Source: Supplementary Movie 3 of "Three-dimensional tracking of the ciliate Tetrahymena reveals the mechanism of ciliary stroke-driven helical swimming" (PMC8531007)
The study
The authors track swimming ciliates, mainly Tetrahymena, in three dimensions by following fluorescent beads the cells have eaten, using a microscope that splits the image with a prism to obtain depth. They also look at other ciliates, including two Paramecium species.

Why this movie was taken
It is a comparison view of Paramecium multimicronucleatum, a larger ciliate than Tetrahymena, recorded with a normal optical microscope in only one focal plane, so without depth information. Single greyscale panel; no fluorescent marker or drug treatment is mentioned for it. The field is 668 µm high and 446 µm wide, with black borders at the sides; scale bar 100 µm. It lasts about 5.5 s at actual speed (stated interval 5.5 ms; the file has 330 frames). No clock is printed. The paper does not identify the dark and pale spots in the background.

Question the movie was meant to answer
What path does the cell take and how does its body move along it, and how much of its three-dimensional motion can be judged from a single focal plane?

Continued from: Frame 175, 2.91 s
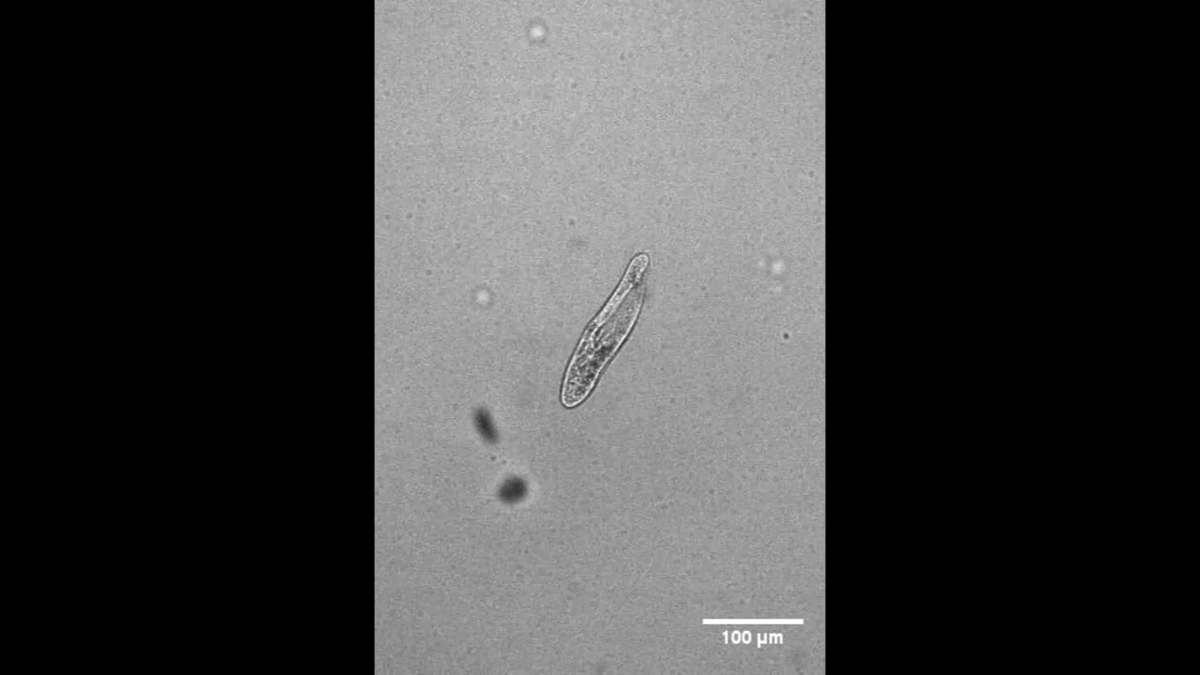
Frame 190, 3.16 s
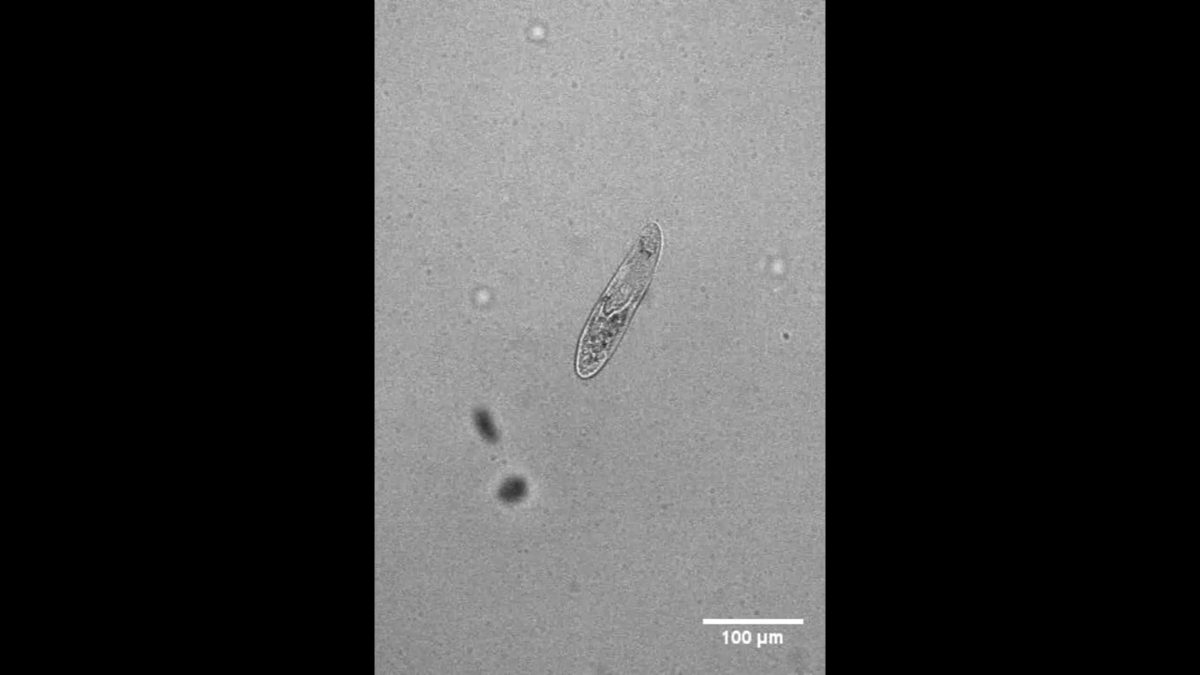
The *Paramecium* is back at full early speed on an uninterrupted forward beat: both ends advance about 33-34 µm in 0.25 s, near 135 µm/s after about 120.

The roll brings its probable oral groove back across the middle of the body. The fold along the flank loses its prominence, the neck-like anterior fills out to an even spindle, and a sharply bounded, V-shaped pocket emerges at mid-body in front of the granule-packed rear. This is probably the groove narrowing into the buccal cavity; no food vacuole is seen forming there. Projected length stays near 170 µm, so bending is not needed.

A similar pocket appeared around 0.84 s, also at high speed, but its channel slanted the other way. The two views are therefore probably opposite faces seen through a transparent cell, half a turn apart. Half a roll then takes about 2.3 s and a full one about 4.6 s.

The axis turns only about a degree and the tip now travels nearly along it, so the sideways swing has almost stopped. One tip edge has turned bright on its outside while the posterior is still dark-edged. The head has probably recrossed the focal plane ahead of the rear, in the opposite direction to the crossing at 0.5-0.8 s.

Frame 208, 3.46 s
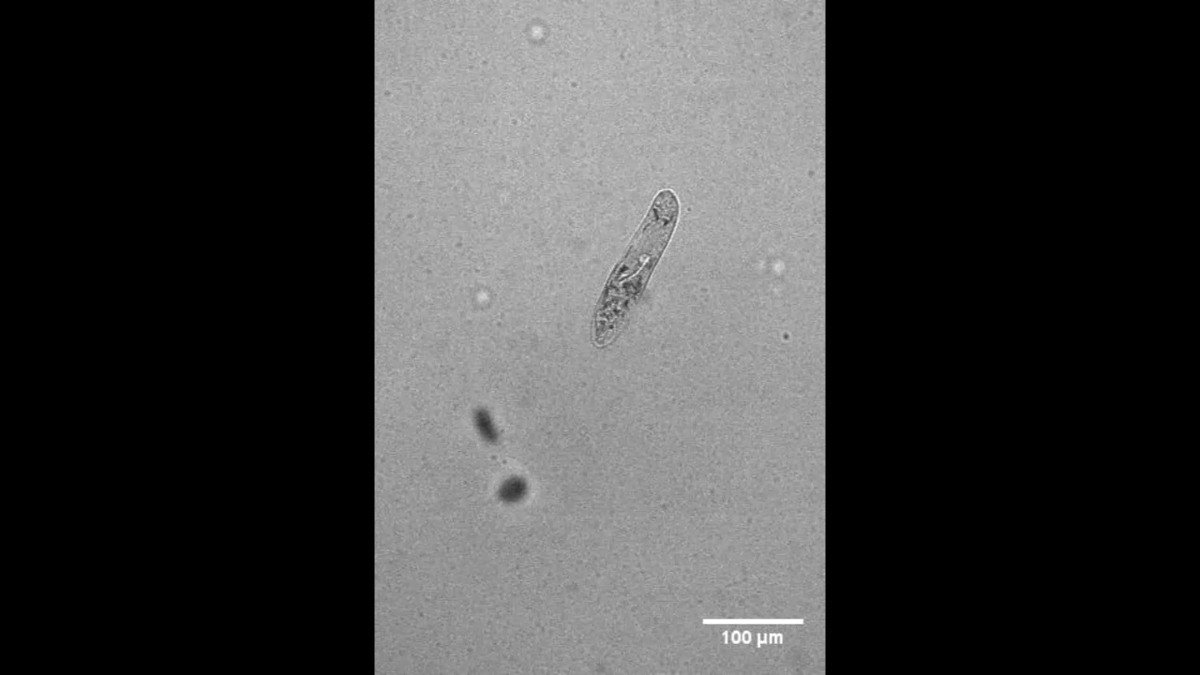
The *Paramecium* keeps swimming forward with an uninterrupted, probably rearward beat. Both ends advance about 33-34 µm in 0.30 s, near 112 µm/s after about 135, so thrust or hidden depth motion still fluctuates without a pause or backing.

The roll continues: the V-shaped pocket narrows into an oblique pale channel, while a round, pale vesicle at its forward end sharpens and moves from the midline partway to one flank. It lies about 72 µm behind the tip, matching the vesicle that faded near 2.6 s, so it is probably the same one and rolling or focus hid it, not emptying. A contractile vacuole with a radial canal could look like this, so assigning the whole V to the oral groove is less secure.

The tip regains a crisp, bright outer rim while the posterior rim loses contrast. The change that began at the head is thus moving back along the body, as it did in the other direction between 0.5 and 1.5 s. The cell is probably passing back through the focal plane head first, its body slightly pitched. Projected length stays near 170 µm and the axis turns only about a degree. This return in depth supports a helix, but its handedness remains unresolved.

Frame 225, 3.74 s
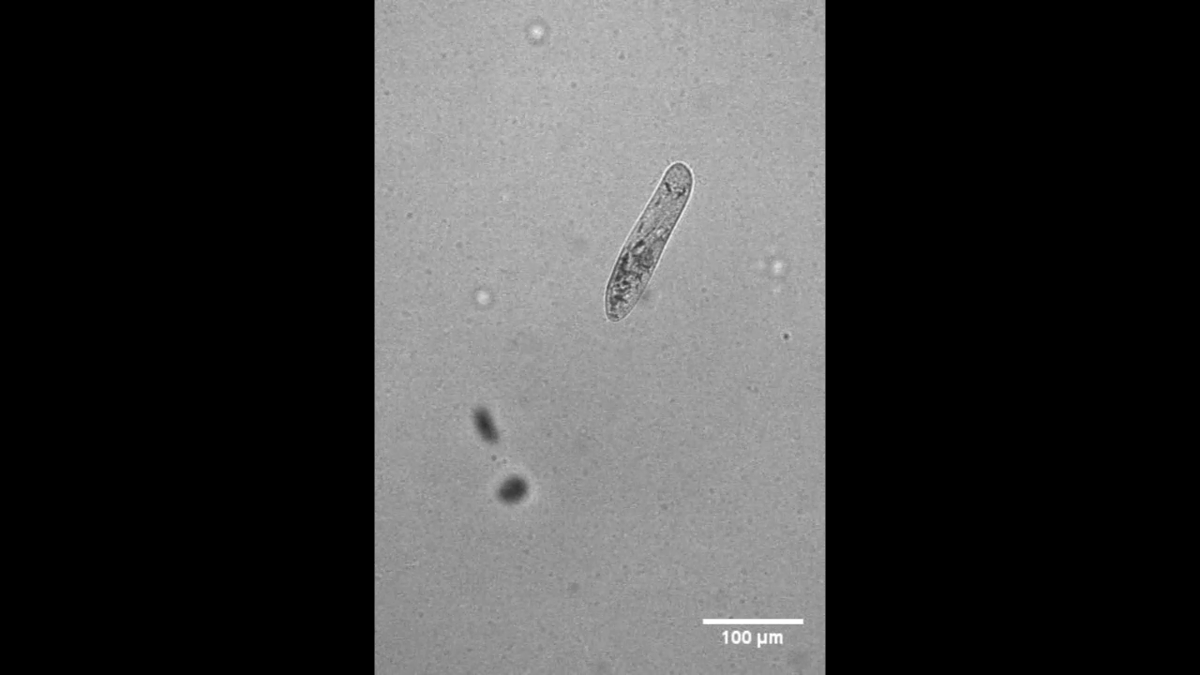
The *Paramecium* keeps swimming forward at an almost unchanged pace, probably on the same rearward ciliary beat. Both ends advance about 30 µm in 0.28 s, near 108 µm/s after about 112, without a pause or reversal.

The roll continues to reshape the silhouette: the shoulder beside mid-body disappears, leaving a smooth, nearly straight-sided spindle. The pale vesicle stays about 73-75 µm behind the tip but edges toward the nearer flank, then dims after about 3.64 s as the oblique channel fades with it. Because it shifts sideways while dimming, rolling out of focus probably explains most of this. Emptying of a contractile vacuole, which would normally be abrupt, remains possible.

The posterior rim, faint at first, sharpens and gains a bright outer border like the one the tip already has. The rear has therefore probably followed the head through the focal plane, returning most of the cell to the side where it began the movie. Projected length stays near 171 µm and the axis turns only about a degree, so this plane still hides the size of the depth swing and the roll's handedness.

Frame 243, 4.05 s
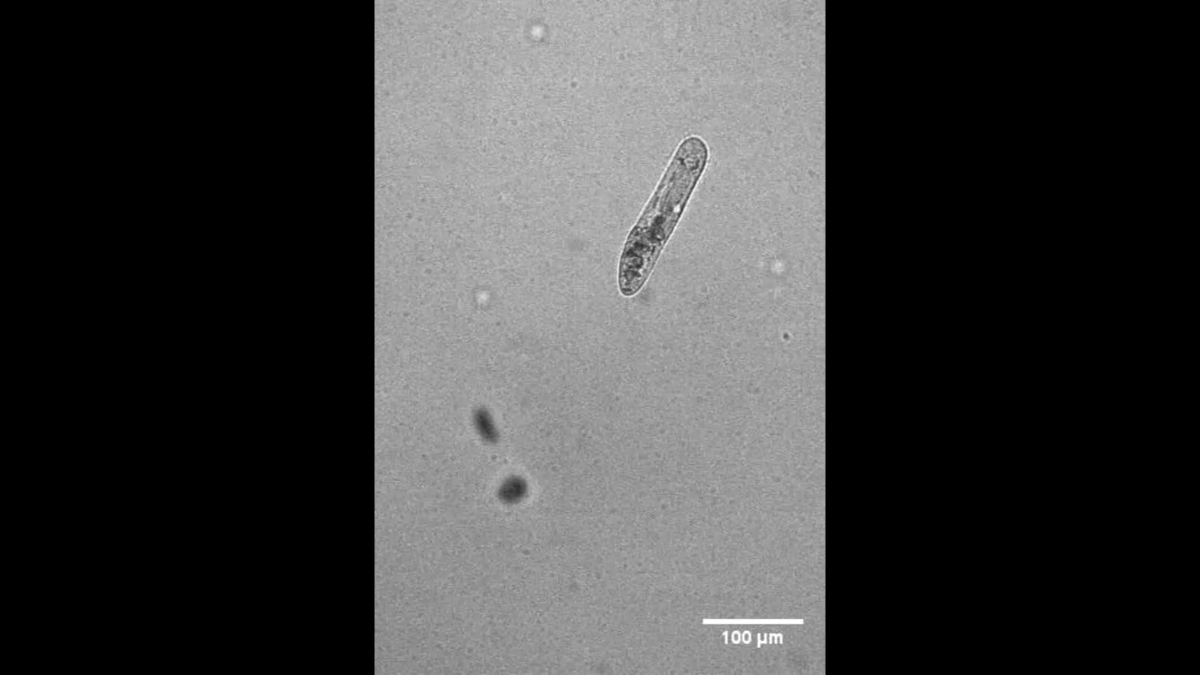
The *Paramecium* keeps swimming forward on a probably rearward beat, but slows slightly: both ends advance about 29-30 µm in 0.31 s, near 95 µm/s after about 108, with no pause or reversal.

The roll continues, replacing the straight spindle with a gently S-shaped profile as a shoulder emerges behind mid-body and the flank in front of it flattens. The pale vesicle, still about 74 µm behind the tip, moves against the opposite flank and brightens into a compact spot. Its quick return makes emptying an unlikely cause of the earlier dimming, since contractile vacuoles usually refill over seconds; rolling and focus explain it better.

The axis turns only about a degree, and the cell travels within a few degrees of it. A similar slow advance, S-shape and marginal vesicle occurred around 1.9 s, but there the vesicle lay on the other flank and the S was reversed. The two views are therefore half a turn apart, and a full roll takes about 4.5 s. The edges are also bright now and were dark then, so the cell probably lies on the opposite side of the focal plane. Roll and depth thus seem to change together, as in a helix, but handedness remains hidden.

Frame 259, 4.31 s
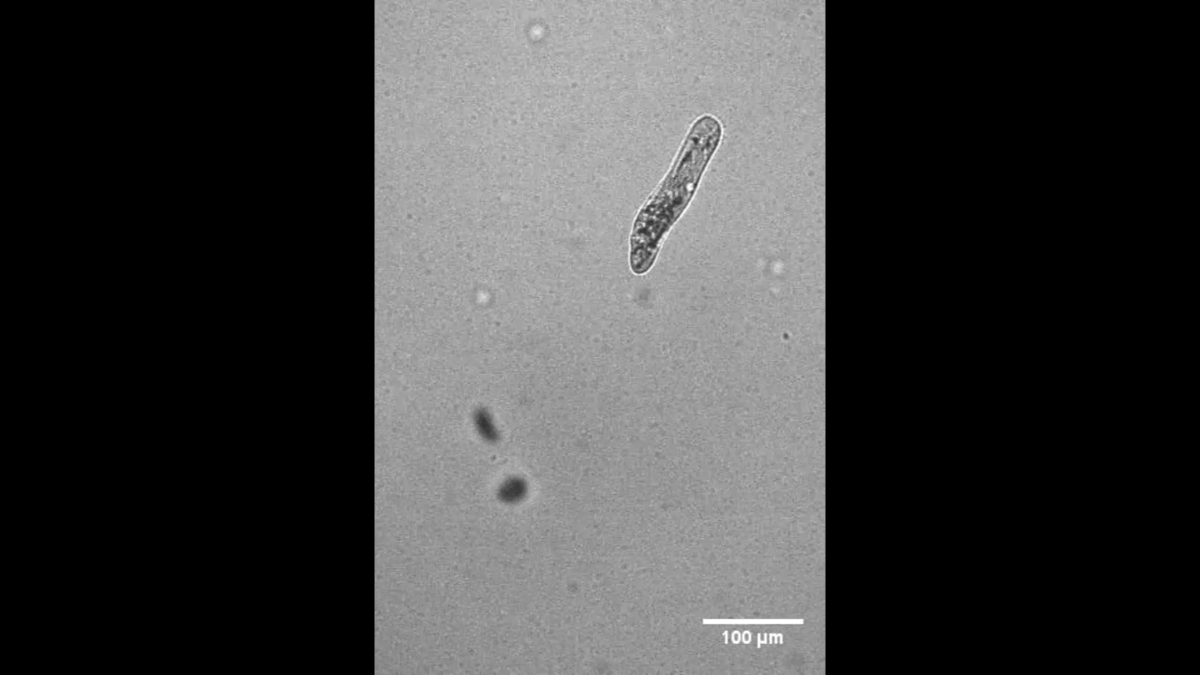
The *Paramecium* keeps swimming forward with probably the same rearward beat. Both ends advance about 24-25 µm in 0.26 s, near 93 µm/s, so the recent slowdown has levelled off without a pause or backing.

Rolling deepens the S-shaped profile: the flank carrying the pale vesicle hollows out behind mid-body while the opposite flank bulges, and the posterior inclusions look finer and brighter-speckled, probably because the turn brings others into focus. The vesicle stays about 74 µm behind the tip near the same flank, with no collapse, so nothing here shows a contractile vacuole discharging. Projected length remains near 172 µm, again consistent with a stiff body.

Both ends travel within a few degrees of a body axis that has almost stopped turning, so there is little yaw. The S-shape and marginal vesicle are the mirror image of the phase around 1.9-2.1 s, which makes the interval of about 2.3 s half a roll. A full roll would then take about 4.6 s and cover roughly 500 µm of projected path. The cell slows in both mirrored phases, so its speed dips about twice per roll. The size of any depth swing and the handedness remain hidden.

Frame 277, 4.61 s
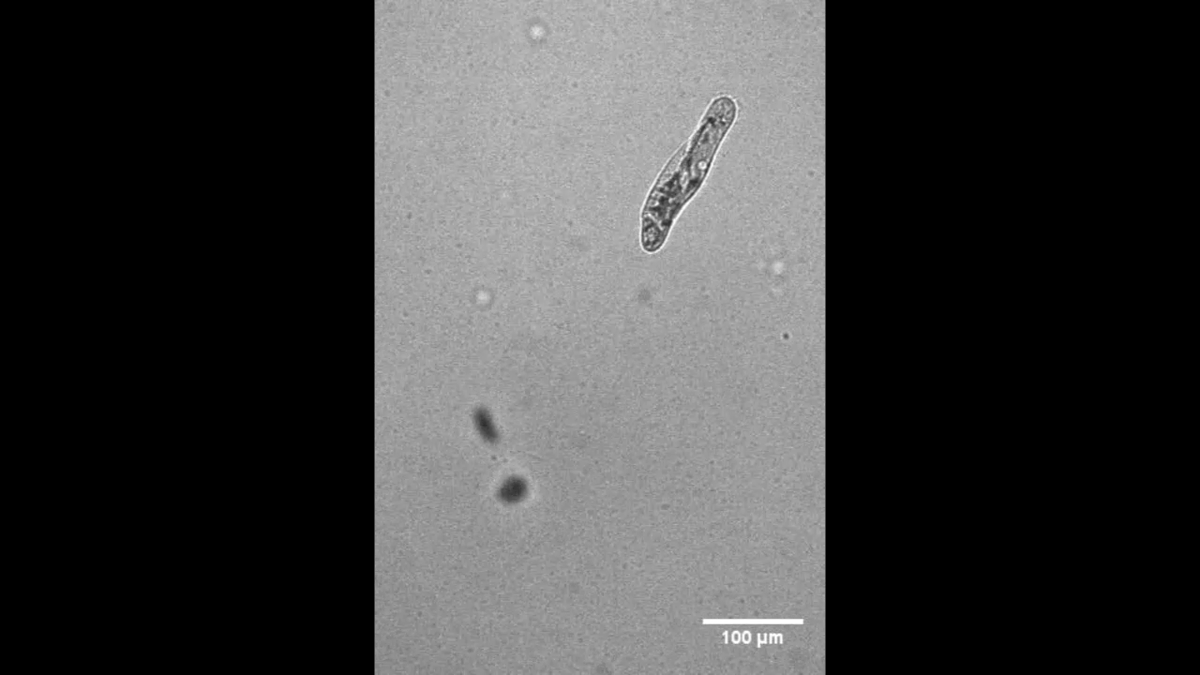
The *Paramecium* keeps swimming forward without pausing or backing, still probably on a rearward ciliary beat. Its ends advance about 24-26 µm in 0.30 s, near 83 µm/s, the slowest so far but close to the earlier minimum of about 92.

The roll turns a new edge into profile. From about 4.41 s a thin, clear fold, probably a lip of the oral groove, widens along the flank behind the narrow anterior. The vesicle moves slightly inward from the opposite margin and shows its rim again, still about 73 µm behind the tip, with no discharge. Projected length stays near 172 µm, so bending need not be invoked.

The fold and vesicle resemble those near 2.36 s, but on exchanged flanks, so that view was half a turn away. The better match is the very start of the movie: at 0.00 s the fold lay on this flank and the vesicle beside the other, with the same inclusions in the anterior. The cell has therefore probably completed one full roll in about 4.6 s. The axis swings about 2°, now in the opposite direction to its swing before 3.16 s, and the tip travels some 15° off it while the tail nearly follows it. Such a reversal would be expected half a helical turn later. Handedness and the size of the depth swing remain hidden.

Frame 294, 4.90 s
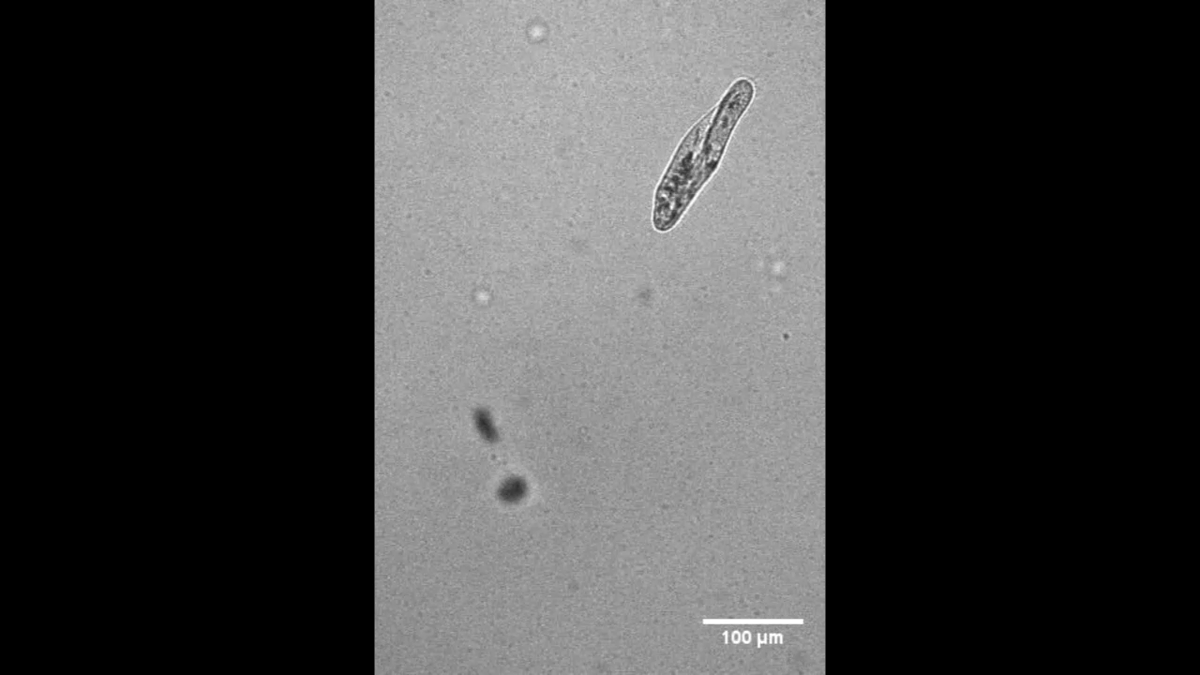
The *Paramecium* keeps swimming forward on a probably unchanged rearward ciliary beat: its ends advance about 24-26 µm in 0.29 s, near 85-90 µm/s, so the slowdown has levelled off without a pause or backing.

The roll carries the thin-edged fold, probably an oral groove lip, farther into profile. It widens toward the narrow anterior while the notched tail smooths into a rounded end. The vesicle stays about 73 µm behind the tip but loses its sharp rim after about 4.80 s. The outline mirrors that near 2.67 s, half a turn earlier, and repeats the view near 0.2-0.3 s, when the fold lay on this same flank. A full roll of about 4.7 s fits both. The vesicle fades in both mirrored phases without clear shrinkage, so rotation explains it better than contractile vacuole emptying.

The axis swings another 2-3°, the tip moving about 15-20° off it while the tail nearly follows it. This yaw is opposite in direction to that at 2.67 s, as a shallow helix would produce after half a turn. Speed matches less well, about 105 µm/s at the earlier phase, so roll phase alone does not set it; thrust or hidden depth motion may also vary.

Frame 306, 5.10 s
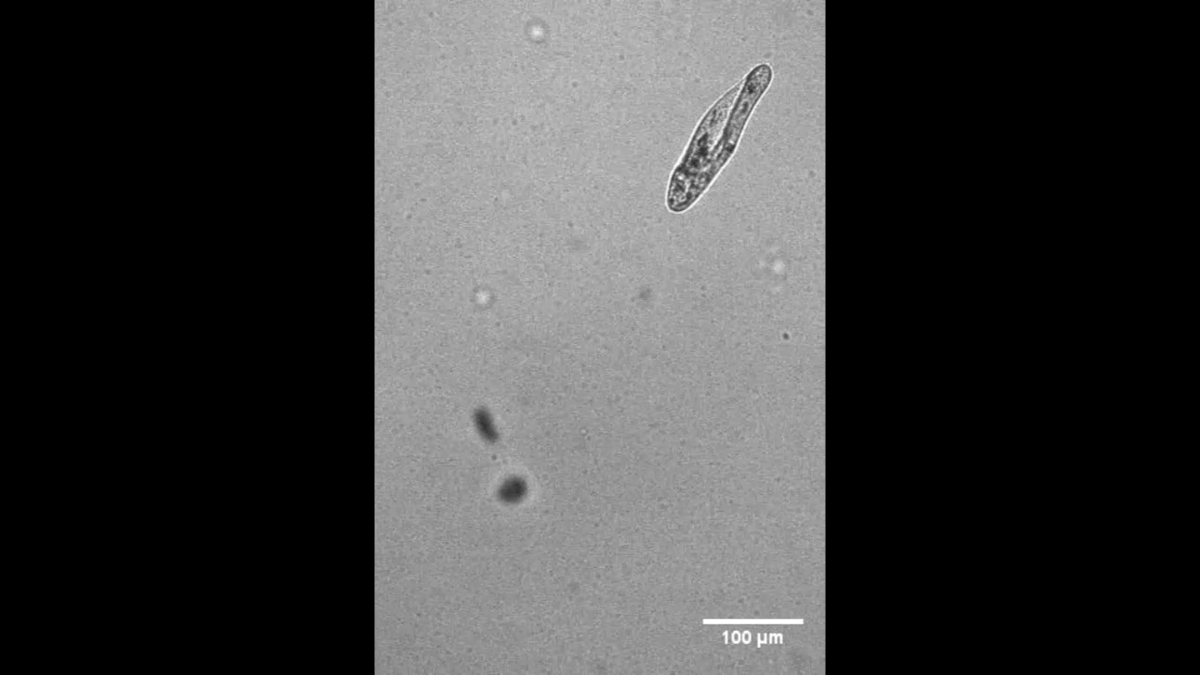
The *Paramecium* speeds up again on an uninterrupted forward beat: both ends advance about 22-24 µm in 0.20 s, near 115 µm/s after 85-90, with no pause or backing.

The roll brings the front of the thin-edged fold, probably an oral groove lip, closer to the tip, from about 45 to 30 µm behind it, beside a narrow, neck-like anterior. Between the fold and the dark boundary the pale, wedge-shaped area widens, probably as the groove turns toward view. The mirror image of this look, at a speed near 120 µm/s, occurred around 2.91 s, half a turn earlier. Speed therefore rises at both mirrored phases, so it tracks roll better than my last note allowed, although thrust and depth motion remain inseparable.

The axis swings another 1-2°, with the tip travelling almost 20° off it and the tail less, continuing the helix-like yaw in the direction opposite to that at 2.91 s. The tip stays crisp and bright-edged, whereas at 2.91 s it was dark-edged and fading, so the cell probably lies on the other side of the focal plane and the head has not yet begun to cross it. Projected length stays near 172 µm.

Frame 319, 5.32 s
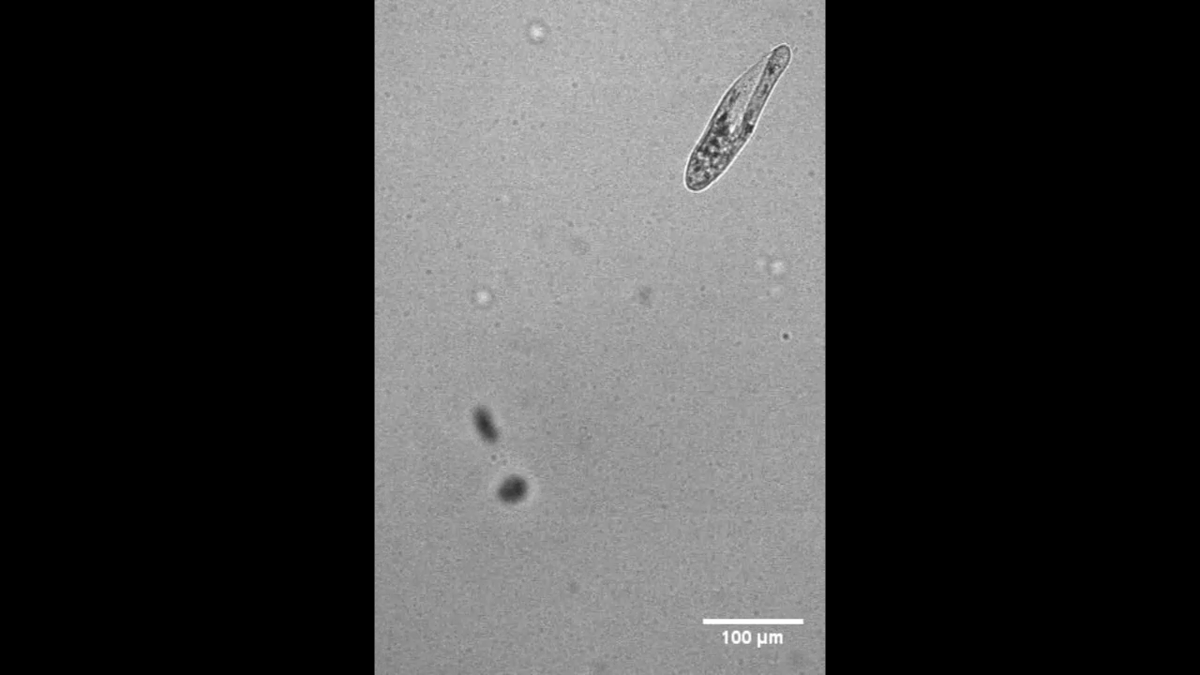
The *Paramecium* keeps accelerating on an uninterrupted, probably rearward ciliary beat: both ends advance about 28 µm in 0.22 s, near 127 µm/s after about 115, with no pause or backing.

The roll slims the anterior into a narrower neck and carries the front of the flank fold to within about 15 µm of the tip, while the pale wedge behind it sharpens toward a V-shaped point at mid-body. This is probably the groove narrowing toward the buccal cavity. It mirrors the approach to the pocket seen at 3.16 s and repeats, on the same flank, the view near 0.5-0.6 s, again fitting a full roll of about 4.7 s. Different inclusions come into view in the rear, consistent with turning.

The yaw almost stops, as it did near 3.16 s, but both ends now travel about 10° to one side of the axis, so the cell sideslips. The tip's bright border begins to thin while the posterior keeps its own, perhaps the start of another head-first approach to the focal plane. Over little more than one apparent turn, the plane reveals roll phase, projected speed, yaw and when the cell crosses focus; it leaves the depth amplitude and handedness undetermined.

